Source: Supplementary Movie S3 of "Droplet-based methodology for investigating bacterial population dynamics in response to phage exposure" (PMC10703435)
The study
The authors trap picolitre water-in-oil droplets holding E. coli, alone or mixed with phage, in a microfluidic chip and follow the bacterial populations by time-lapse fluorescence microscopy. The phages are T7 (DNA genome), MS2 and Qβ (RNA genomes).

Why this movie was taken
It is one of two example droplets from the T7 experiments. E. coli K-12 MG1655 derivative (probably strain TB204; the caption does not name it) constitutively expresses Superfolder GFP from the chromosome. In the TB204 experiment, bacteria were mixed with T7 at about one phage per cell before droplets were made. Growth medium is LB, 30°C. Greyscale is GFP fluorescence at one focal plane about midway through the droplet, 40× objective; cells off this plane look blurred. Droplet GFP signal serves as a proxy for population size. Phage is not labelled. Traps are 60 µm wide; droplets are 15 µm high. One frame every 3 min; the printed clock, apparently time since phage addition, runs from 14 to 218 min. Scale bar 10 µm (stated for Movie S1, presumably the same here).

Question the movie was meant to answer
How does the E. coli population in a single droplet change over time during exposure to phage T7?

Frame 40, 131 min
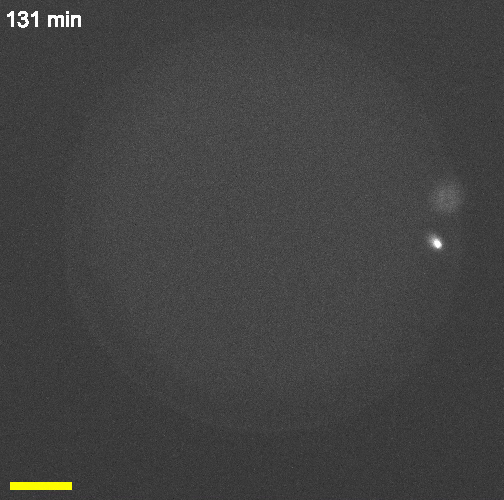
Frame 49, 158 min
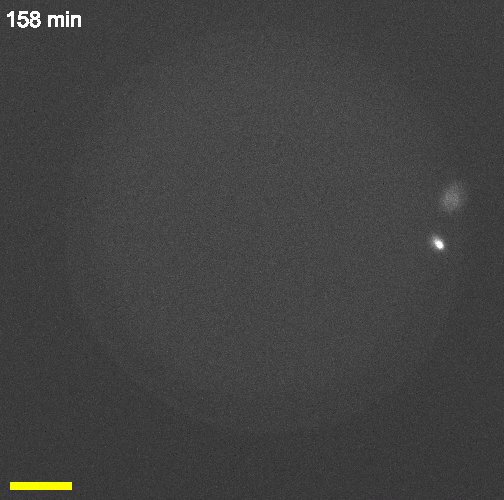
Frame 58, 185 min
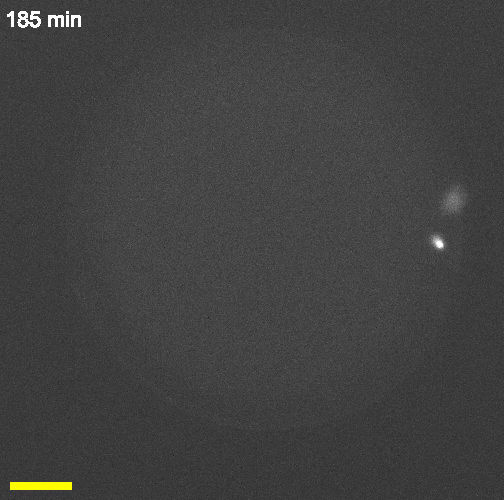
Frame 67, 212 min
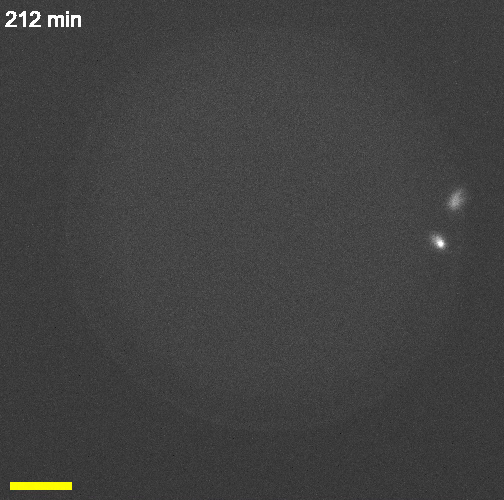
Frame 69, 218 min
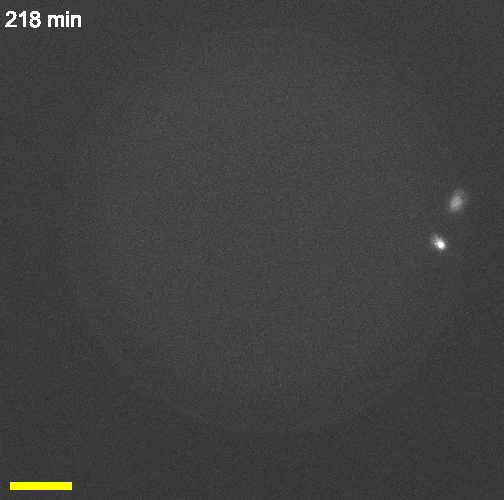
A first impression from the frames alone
Two cells keep GFP for about 100 min after all others are lost, without visible division. Both bodies persist from 119 to 218 min although released phage should reach them. One is a normal-looking rod in the plane at 182 min. The sharper one's slowly falling GFP argues against growth. Dormant or stalled infected cells, cells with blocked lysis, receptor-poor non-growers and dead unburst cells all fit. This would make droplet GFP overestimate viable survivors. The other T7 droplet loses every cell, so frequency is unknown.

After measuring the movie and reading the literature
Two bacteria outlast phage attack without growing
In one of two filmed droplets, two intact-looking E. coli cells kept their fluorescent protein for about 100 minutes after a virus had burst all the others, with no visible growth or division; the authors report the two leftover cells but not how long they lasted or that they did not grow.

What cannot be tested comes first: the movie has no infection marker, no viability dye and no regrowth step, so the cause of survival is inference. What is seen is that two cells remain in one of two T7 droplets.

Phage T7 bursts E. coli in about half an hour at 30°C (authors' figure). Here most loss of signal falls between about 75 and 119 min, and the medium brightens slightly as cells burst. From 119 to 218 min two bodies remain and no others.

Both look like single cells with sealed envelopes. The upper one is sharp only at 110, 179 and 182 min, where it is a rod about 2.5 µm long with fluxes 20,764, 20,783 and 20,883. Its link across the first defocus is by position. Doubling every 24-36 min would have given four- to eight-fold. Its out-of-focus signal does climb 14% per 100 min, which I assign to returning focus. The lower cell keeps its length and fades 7-11%, no more than the medium (16%), so fading is not evidence about its physiology. The same kind of measurement detects growth in the MS2 movie.

Arrest is not special to the survivors. Bodies A and B, followed from 14 min, changed by only 15-20% over more than 80 min and then disappeared; all four isolated bodies or groups tracked vanished without reappearing in the central or left droplet. Some early growth did occur, so arrest was not immediate. Released phage should have reached both survivors (rough estimate). Stalled or very late infection is my leading reading at about 50%; earlier dormancy, a sealed corpse or a receptor-poor non-grower stay open. Growing resistant mutants and GFP-filled debris are disfavoured. That droplet GFP overcounts living cells is untested.

In the other T7 droplet the last body is gone by 128 min.

The authors report the core fact: two cells left in this movie, 0-2 per droplet, 99.4% killed, a low T7 tail in Fig 4, and microplate clearance in Fig S3. In what I read they give no duration, size or growth state. The nearest opened paper, Attrill et al., showed viable non-growing E. coli after T4 with a dye; Maffei et al. showed T7 hibernating in deep-dormant cells. What is left is a 99-minute, growth-free measurement of two cells: a small addition. The deciding test is fresh medium, a permeability dye and a T7-promoter reporter over many droplets.

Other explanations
1) Cells dormant before phage arrived, possibly with hibernating phage (about 22%). For: flat GFP and length; T7 hibernates in deep-dormant E. coli. Against: log-phase culture, fresh LB; survivors cannot be followed back through the bright hub before about frame 30, so untested. 
2) Dead but unburst cells with a sealed envelope (about 17%). Would look identical; untested. 
3) Receptor-poor, non-growing cells (about 8%). Known for T4; no receptor data here. 
4) Genetically resistant growing cells (about 2%). Uninfected doubling is 24 min (droplets, strain TB193 F+) to 36 min (microplate, TB204), predicting 4-8 fold GFP in 72 min; the upper cell shows 1.006 fold. Only a long lag would save it. 
5) GFP-filled debris or ghosts (about 1%). Against: sharp rod shape; A-D lose their GFP within one or two frames, or by steps of half, and medium signal rises 10.5 to 12.9 during the lysis wave.

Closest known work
NEAREST: PMC8509860 (Attrill et al. 2021, opened): single E. coli exposed to T4 in a microfluidic device; some stay viable but non-growing at 24 h by propidium iodide, and the paper likens them to persister cells not lysed by phage in earlier work. Same: unlysed, non-growing single cells. Differs: T4, refuge channels, viability tested. 
PMC10703435 (source, opened): the same two cells reported as leftovers. 
PMC10761892 (Maffei et al. 2024, opened): T7 hibernates in deep-dormant E. coli and replicates on early stationary cells; bulk cultures. 
PMC10783111 (abstract only): T2-induced persister cells through MqsRAC. 
PMC8365609 (abstract only): T7 lacking its holin lyses late. 
LEFT AS NEW: only the duration (99 min) and the growth-free GFP and length measurement for two cells with T7. Searches for T7 single-cell lysis-time variation gave no direct match; limited search.

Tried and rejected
Repeated or spliced frames: none. Upper body's rising aperture signal as growth: rejected on sharp frames 33, 56, 57, with no sharp frame after 182 min. Lower body's falling GFP as evidence against growth: weak, because it is clipped and no larger than the medium's fade; unchanged length is the better evidence. Arrest as a mark of special survivors: not supported, bodies A and B were nearly flat for over 80 min and then vanished. A-D having moved rather than burst: no body reappears in the central or left droplet; moving into the right-hand hub is not strictly excluded, but its signal falls too. Survivors as a general T7 outcome: 1 of 2 movies only. GFP overestimating viable survivors: untested; remaining thresholded signal is about 3% of peak (upper bound because the peak is clipped), against 0.6% in the paper's mean.

